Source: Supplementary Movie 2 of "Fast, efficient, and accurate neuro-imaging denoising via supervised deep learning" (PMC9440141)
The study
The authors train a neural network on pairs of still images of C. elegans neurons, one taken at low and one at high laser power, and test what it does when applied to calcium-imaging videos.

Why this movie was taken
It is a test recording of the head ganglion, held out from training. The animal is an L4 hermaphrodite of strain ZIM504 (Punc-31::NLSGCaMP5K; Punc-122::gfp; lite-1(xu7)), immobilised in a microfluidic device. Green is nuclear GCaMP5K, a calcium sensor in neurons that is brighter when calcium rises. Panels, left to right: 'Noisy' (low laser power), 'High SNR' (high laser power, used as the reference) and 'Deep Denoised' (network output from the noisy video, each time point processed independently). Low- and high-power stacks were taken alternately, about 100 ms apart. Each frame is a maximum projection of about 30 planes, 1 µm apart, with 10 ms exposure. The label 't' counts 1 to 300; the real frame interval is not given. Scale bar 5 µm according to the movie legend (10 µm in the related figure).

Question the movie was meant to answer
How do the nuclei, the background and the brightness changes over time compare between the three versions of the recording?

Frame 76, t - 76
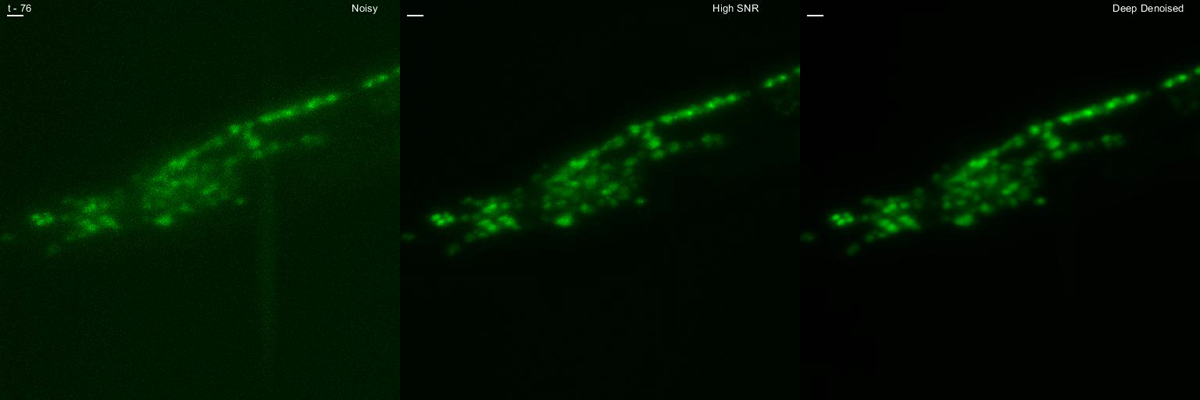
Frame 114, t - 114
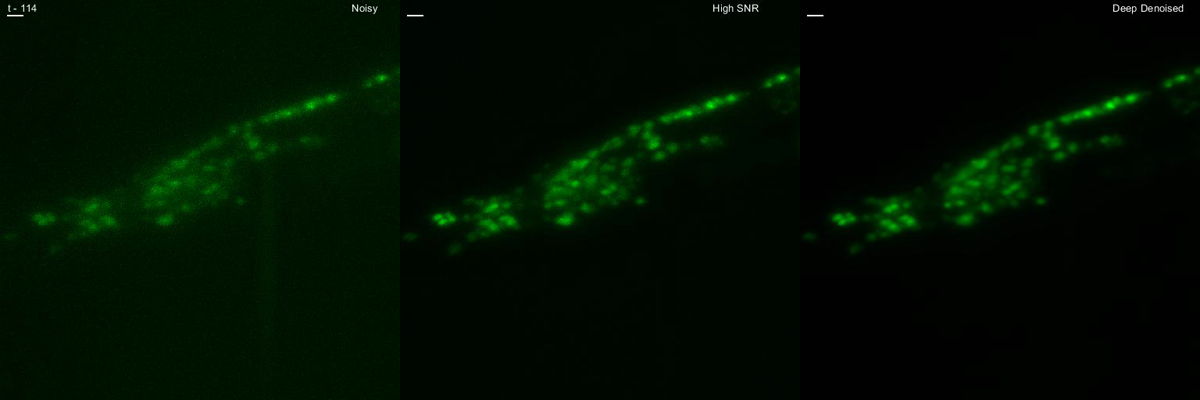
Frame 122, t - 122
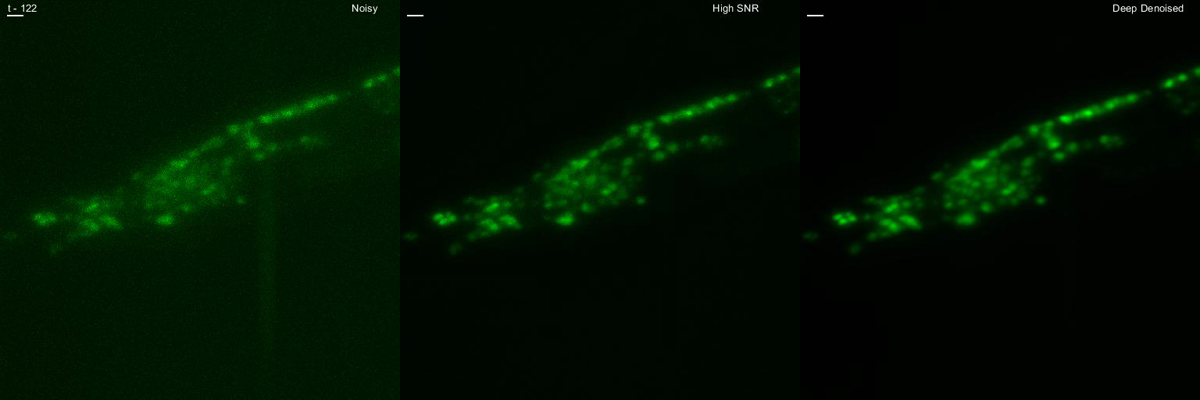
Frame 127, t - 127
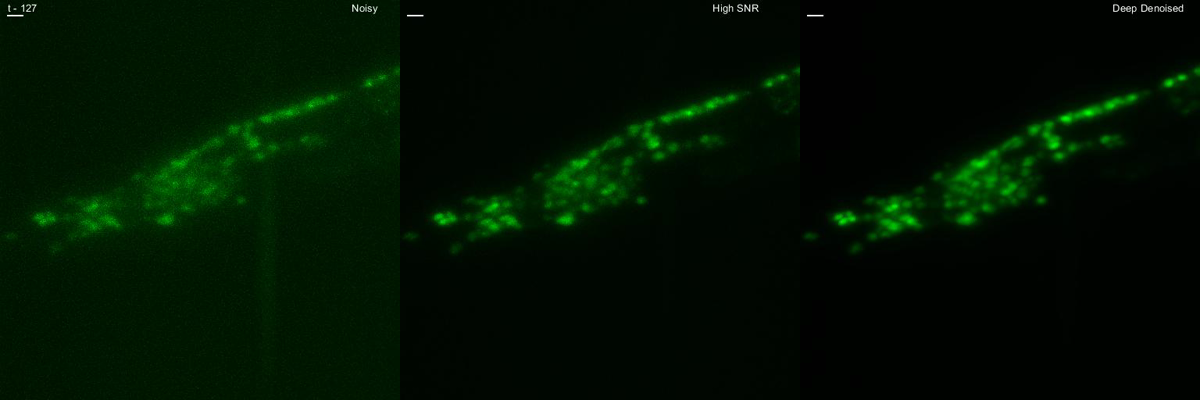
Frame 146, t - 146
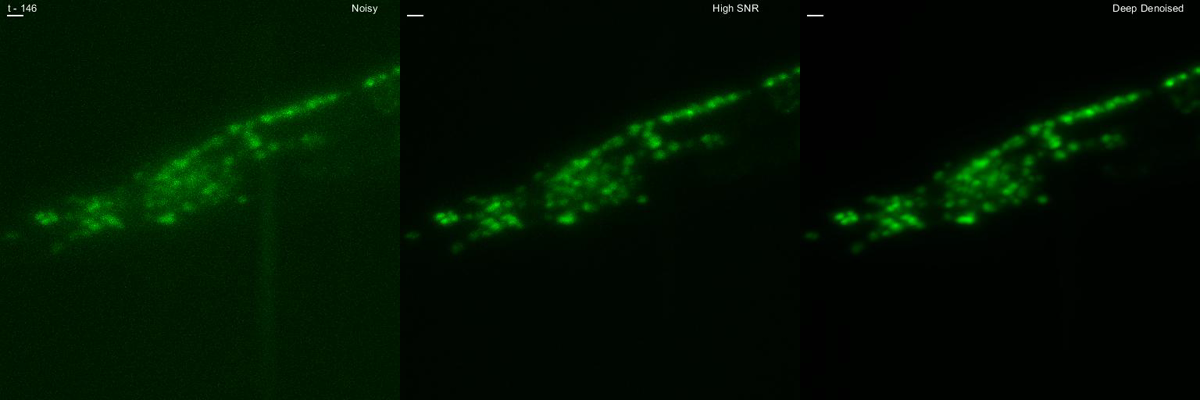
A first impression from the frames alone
A transition neuron marks only the first, third and fifth bout endings. The notes record one nucleus that brightens briefly as the cord-and-ganglion set falls at about t 55-58, 114-117 and 205-207, but not at the endings near t 73 and 138. Its pulse is therefore neither a passive consequence of every switch-off nor a simple function of bout length, since the bout ending near t 114 was short. In other worms, turn neurons such as SMDV and RIV are active in some post-reversal turns. My guess is that this cell reports one of two exit types, for example ventral rather than dorsal turn commands, and that a different cell may be active at t 73 and 138. With five endings, strict alternation could be chance.

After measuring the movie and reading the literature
Two cell groups split the reversal endings
In this one immobilised worm, one head nucleus flashes at three of six endings of a "backward-like" brain state and a separate pair of nuclei flashes at the other three, which fits the already reported either/or firing of the dorsal and ventral turning neurons.

The first reader saw one nucleus in the large ganglion brighten at the first, third and fifth bout endings, and guessed that it marks one of two exit types, with another cell for the rest. The pattern is real and the other cells are there. What the cells are, which turn they command and whether they end the bout cannot be tested in this movie.

The bout cells rise and fall together and oppose a second set, as expected of fictive backward and forward states in a held worm. A detector that ignores the candidate cells finds six falls of the bout set: five full endings and one partial dip near t 42-44 that the first reader did not count. Nucleus A fires at three of six (t 55, 114, 205), rising 29-39% at high laser power and 38-44% in the separately acquired low-power stacks, and is flat at the other three. The bump sits in the same spot each time and survives division by neighbours, so scaling, drift, bleed and network invention are unlikely.

Two neighbouring nuclei, B1 and B2, fire at the other three endings and not at A's. At the partial ending their fixed-window response is weak, though the peak is plain. Neither group is a pure exit marker. A has a smaller event near t 170; B fires near t 93, 158 and 237; B2 fires alone at t 199-200 inside a bout.

The ordinary explanation is strong. In immobilised worms with identified neurons, Kaplan and colleagues report that every detected fall of the reversal neuron AVA came with a rise of either SMDV or SMDD, never both, and that these groups oscillate antagonistically. Similar anticorrelated clusters are reported in restrained worms. Our naming rests on timing only; RIV, RMD, SAA or RME cells remain possible.

The source paper plots traces that by eye match these cells, unlabelled, in Fig. 4B. It does not discuss endings in the passages read; Supplementary Fig. 12 and Response Fig. 1 do not show them. Its other opened movies cannot test the point.

What remains is the order, B A B A B A. It has p 0.03 under a fair coin but 0.10 under label shuffling, and across all detected events alternation ranges from p 0.045 to 0.38 with the threshold. Chance or a running oscillator suffices. Existing identified whole-brain recordings could settle it, by asking whether consecutive AVA falls alternate between SMDD and SMDV more often than their frequencies predict.

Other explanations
1. Other direction-dependent turn neurons (RIV, RMD, SAA, RME). For: SMDV, RMDV and RIV are higher in ventral turns and SAAV before them; RMED and RMEV follow the SMDs. Against: nothing measured here separates them. About 0.2; it is a variant of the same known kind.
2. Display scaling, drift or denoiser artefact. For: scaling fails in 10-11 frames per panel, and the head drifts up to about 7 px. Against: same pulses at both laser powers, stable against neighbours, same centroid, absent at matched endings. About 0.02.
3. Bleed from the falling bout cell beside A, or overlap. For: rev51 is 11-12 px away. Against: A is a separate blob of opposite sign and does not change at t 44, 73 and 138 though rev51 falls. About 0.02. Two nuclei merged inside A cannot be excluded in a projection.
4. Passive rebound at switch-off. Against: would come at all six endings; A comes at three. About 0.02.
5. Strict alternation as a memory of the last exit, against chance or a running oscillator. B A B A B A over six endings has p 0.03 (fair coin) or 0.10 (label shuffle). With automatic event detection over the whole movie alternation depends on threshold: 9 of 11 steps (p 0.045), 7 of 10 (p 0.26), 5 of 7 (p 0.38). My earlier hand-scored 10 of 12 (p 0.016) is not robust. Chance or oscillator preferred.

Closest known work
Nearest: PMC7014571 (Kaplan et al. 2020, opened as passages). Same: immobilised pan-neuronal imaging; AVA falls coupled to SMDV or SMDD rises, mutually exclusive in 100% of falls. Differs: cells identified and several animals there; no statement on the order of the two exit types in the passages I read.
PMC13661047 (passages): anticorrelated SMDD and SMDV clusters in restrained worms, with NeuroPAL identities; exit order not seen.
PMC13246447 (passages): turn-direction dependence of SMDV, RMDV, RIV and SAAV; freely moving.
PMC7338056 (passages): AIB and RIV in reversal-to-turn transitions.
PMC6624016 (passages): models the Kato recordings with fictive dorsal and ventral turn labels; does not predict turns.
Kato et al. 2015: cited in these, not opened.
Left as new: only the B A B A B A order, n = 6 endings in one worm, not established.

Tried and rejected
Scaling and failed frames, rigid and non-rigid drift; bleed from the bout cell and denoiser invention. Pixel-wise search for a cell firing at all six endings: none above threshold, while the same search recovers A and B. Alternation over all events: not robust to threshold, so dropped as evidence. A partial ending at t 199-203, suggested by one noisy bout cell, is not in the pooled falls. Any difference in what follows A and B exits: no pattern by eye, not tested. Dorsal/ventral assignment by position: not attempted.

